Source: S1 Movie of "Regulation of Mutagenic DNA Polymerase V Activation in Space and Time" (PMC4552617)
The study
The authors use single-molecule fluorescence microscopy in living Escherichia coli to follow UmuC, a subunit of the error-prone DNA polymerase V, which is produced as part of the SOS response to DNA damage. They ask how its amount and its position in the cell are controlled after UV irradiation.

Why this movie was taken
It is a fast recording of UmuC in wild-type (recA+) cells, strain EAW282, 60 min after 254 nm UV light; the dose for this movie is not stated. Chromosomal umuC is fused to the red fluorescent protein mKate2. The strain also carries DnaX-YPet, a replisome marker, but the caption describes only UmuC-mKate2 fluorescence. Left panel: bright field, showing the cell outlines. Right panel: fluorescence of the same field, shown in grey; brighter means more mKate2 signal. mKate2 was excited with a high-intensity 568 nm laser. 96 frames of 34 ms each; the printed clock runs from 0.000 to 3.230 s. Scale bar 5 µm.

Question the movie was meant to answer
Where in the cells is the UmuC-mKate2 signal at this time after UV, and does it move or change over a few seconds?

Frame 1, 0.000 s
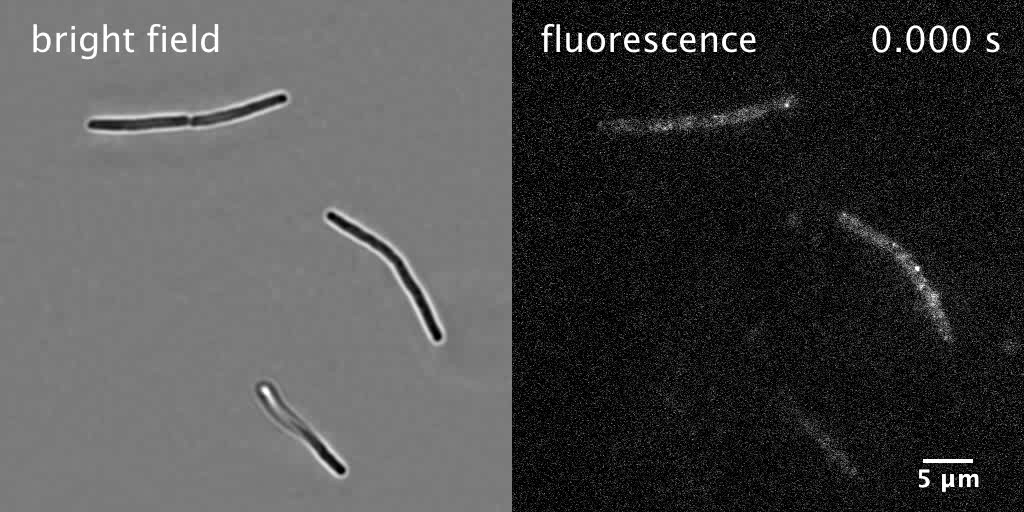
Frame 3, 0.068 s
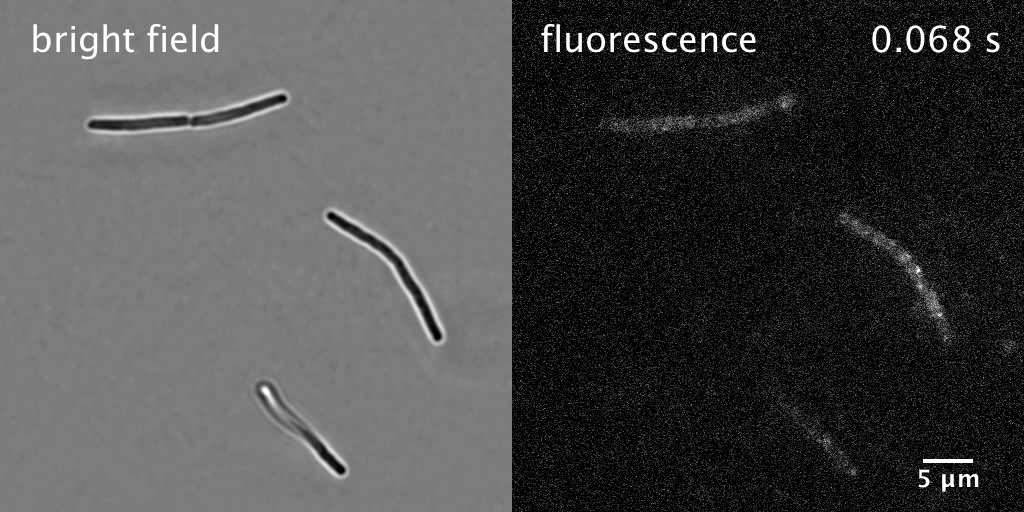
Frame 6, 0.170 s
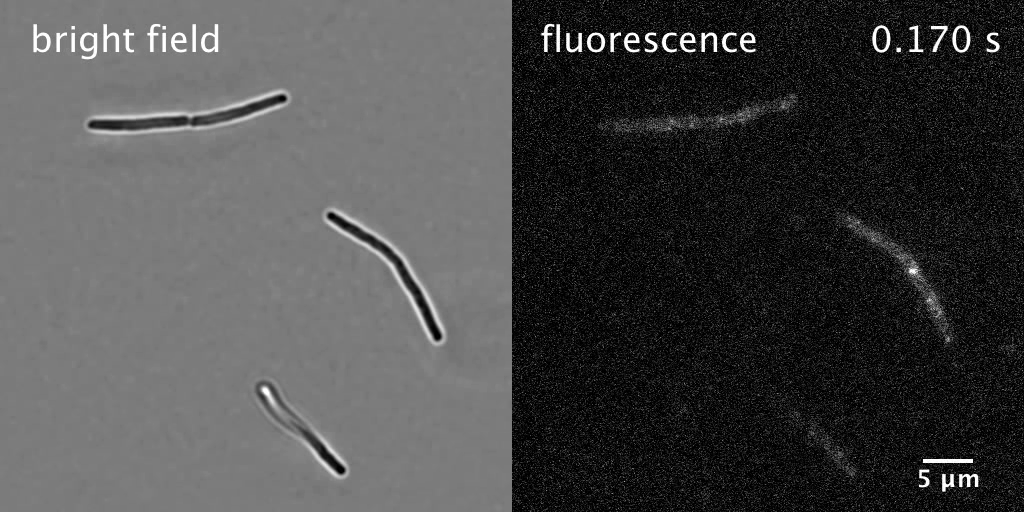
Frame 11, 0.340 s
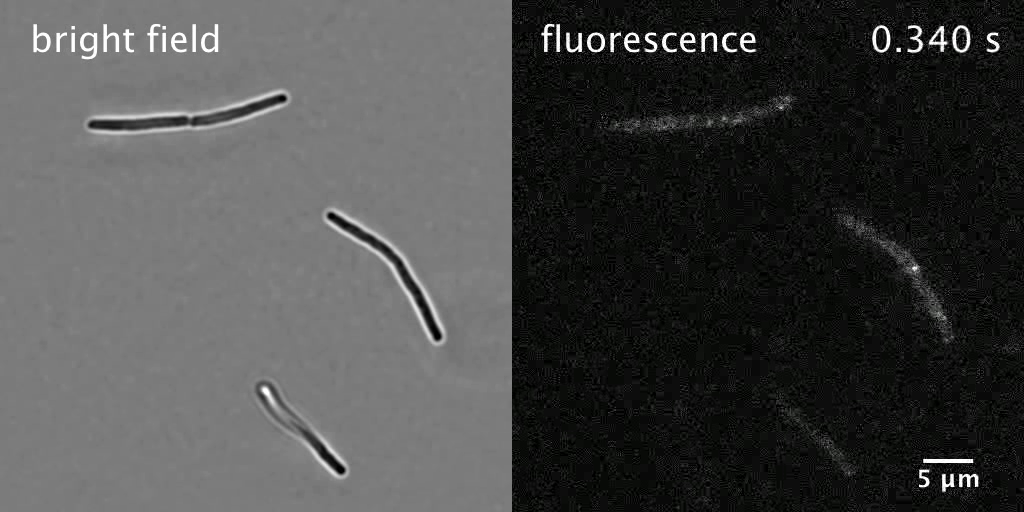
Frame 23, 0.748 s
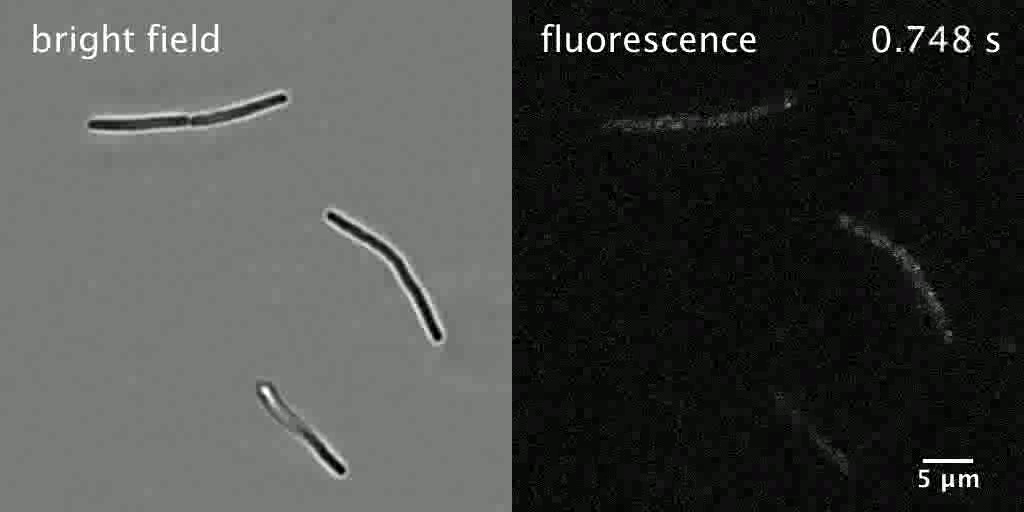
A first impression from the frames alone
UmuC foci keep returning to the same mid-cell site at the bend throughout the movie. Seen: a bright focus at the bend in frames 1-11, then new foci at nearly the same axial position around frames 47, 55-58, 68-71 and 92-94, separated by spells without a sharp focus. The sites cluster within about 1 µm in a cell about 17 µm long, and the bend lies slightly past half the cell length. The notes treat these as separate short tracks and do not ask why the site recurs. Inference: the site may favour UmuC capture, for example a blocked division site, a gap between nucleoids, a long-lived repair or replication centre, or membrane of altered curvature. Chance clustering and better focus in the middle of the cell remain possible.

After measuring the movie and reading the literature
Mid-cell UmuC "hotspot" is not a favoured site
In one bent bacterium, bright UmuC spots do appear several times near the middle, but they are moving spots on different sides of the cell plus one dim spot that stays lit in place for at least about a second, and once that dim spot is counted once the site is no busier than chance.

UmuC, the catalytic part of the mutagenic polymerase pol V, is first held at the inner membrane after UV and later released. The first reader saw its foci come back to one place in a bent filament and asked whether that place captures UmuC. The decisive tests, many filaments and overlays of nucleoid, FtsZ and DnaX, cannot be run: there is one bent cell and no other movie.

The foci are there. In frames 1-12, 46-49, 53-62, 68-69 and 92-94, spots lie at 8.8-10.4 µm along a 17.2 µm cell. This is near the middle, about 2 µm beyond the tightest bend, where there is no excess. Nor is it one spot. The first focus crosses the cell in eight frames, another slides from 9.8 to 10.4 µm, and the last is on the other side.

Among them a dim point stays at 9.3 µm, 0.3 µm off the axis. A fixed point could itself mean repeated capture, so I asked whether it goes dark between detections. In frames 36-71 it never does: 0 of 23 undetected frames are dark, against 83-85% in simulated visits. It is one lasting object that tracking breaks into several "arrivals". 

Counted naively, the window holds 8 of 39 tracks against 3.5 expected (p=0.02), but p=0.13 over the whole cell; the most favourable setting gives 0.066. With each fixed point counted once, 5 are seen against 4.0-5.7 expected. The merging leans against a hotspot, and the test is weak: six artificial episodes at one position were found locally but were not significant over the cell. A weak preference in this cell therefore remains possible; evidence for one does not.

The upper cell behaves alike, with its own fixed points and a raw cluster elsewhere. Heavily compressed frames 13-35 were left out.

The source paper describes both ingredients: foci moving along the periphery, cited to this movie, and static foci over 300 ms, read as DNA-bound mutasomes and almost absent at 60 min. Its pooled maps at 60 min show no mid-cell band by eye. Curvature sorting is known for chemoreceptors in bent E. coli, and membrane-associated RecA bundles form after damage; neither was tested for UmuC.

What the fixed points are is open: held UmuC, mutasomes, or something less interesting, since leaky free mKate2 also gives some membrane foci. That is a small lead. The hotspot itself is not supported.

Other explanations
1. True favoured capture site near mid-cell (division site, nucleoid gap, repair centre), about 10%. For: raw local p=0.011-0.02. Against: scan p 0.066-0.25; excess gone when fixed points are counted once; sites spread over about 1.5 µm and both sides; fixed point is continuous, not returning.
2. Bend curvature recruits UmuC, about 2%. Against: no excess at maximum curvature: 4 tracks in 6-7 µm and 4 in 7-8 µm, expected 4.2 and 5.1.
3. Better focus or illumination mid-cell, about 5%. For: diffuse signal is somewhat higher there. Against: strong foci also at 0.7 µm (fr 69-85) and 15.9 µm (fr 60-96); the null already weights by intensity.
4. Codec or camera artefact, about 3%. For: frames 13-35 change very little and show blocks, so were excluded; some smoothing may remain later. Against: the point has optical width, spans three compression groups, and the strongest comparable peaks lie in or near cells.

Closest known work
Nearest: PMC4552617 (source, opened): same movie; reports mobile peripheral foci and static foci. Differs: no recurrent site discussed, and nearly no static foci at 60 min by its own criterion. What is left as new: only the unexplained dim fixed points in two cells, a lead.
PMC6363387 (opened, passages): RecA storage structures and membrane-associated bundles after damage, noting UmuC's membrane location; a possible anchor, but UmuC recurrence not in the passages read.
PMC5364426 (opened, passages): chemoreceptor clusters enrich at curved membrane in artificially bent E. coli; precedent for the curvature idea, different protein and a population test.
PMC6375631 (opened, passages): restates membrane sequestration of UmuC.
PMC9363994, PMC7470938, PMC5792023: seen in search results only, not opened.

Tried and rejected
Repeated or spliced frames: none identical, but frames 13-35 strongly compressed and excluded. Drift: where clearly detected, fixed points stay within 1 px; the fluorescence centroid was not usable because it follows intensity. Camera fixed pattern: strongest static peaks only in or near cells. Bend enrichment: no excess at maximum curvature. Raw local excess (p=0.011-0.02) not accepted because the window was chosen after seeing the data. Repeated visits to one exact point: rejected for frames 36-71 by the between-detection signal. Earlier statement that the point lasts about 2 s narrowed to the 1.2 s tested, since frames 1-10 and 13-35 are unsafe. Single-frame width at frame 6 (sigma 2.8) not used because the focus is moving or merged.

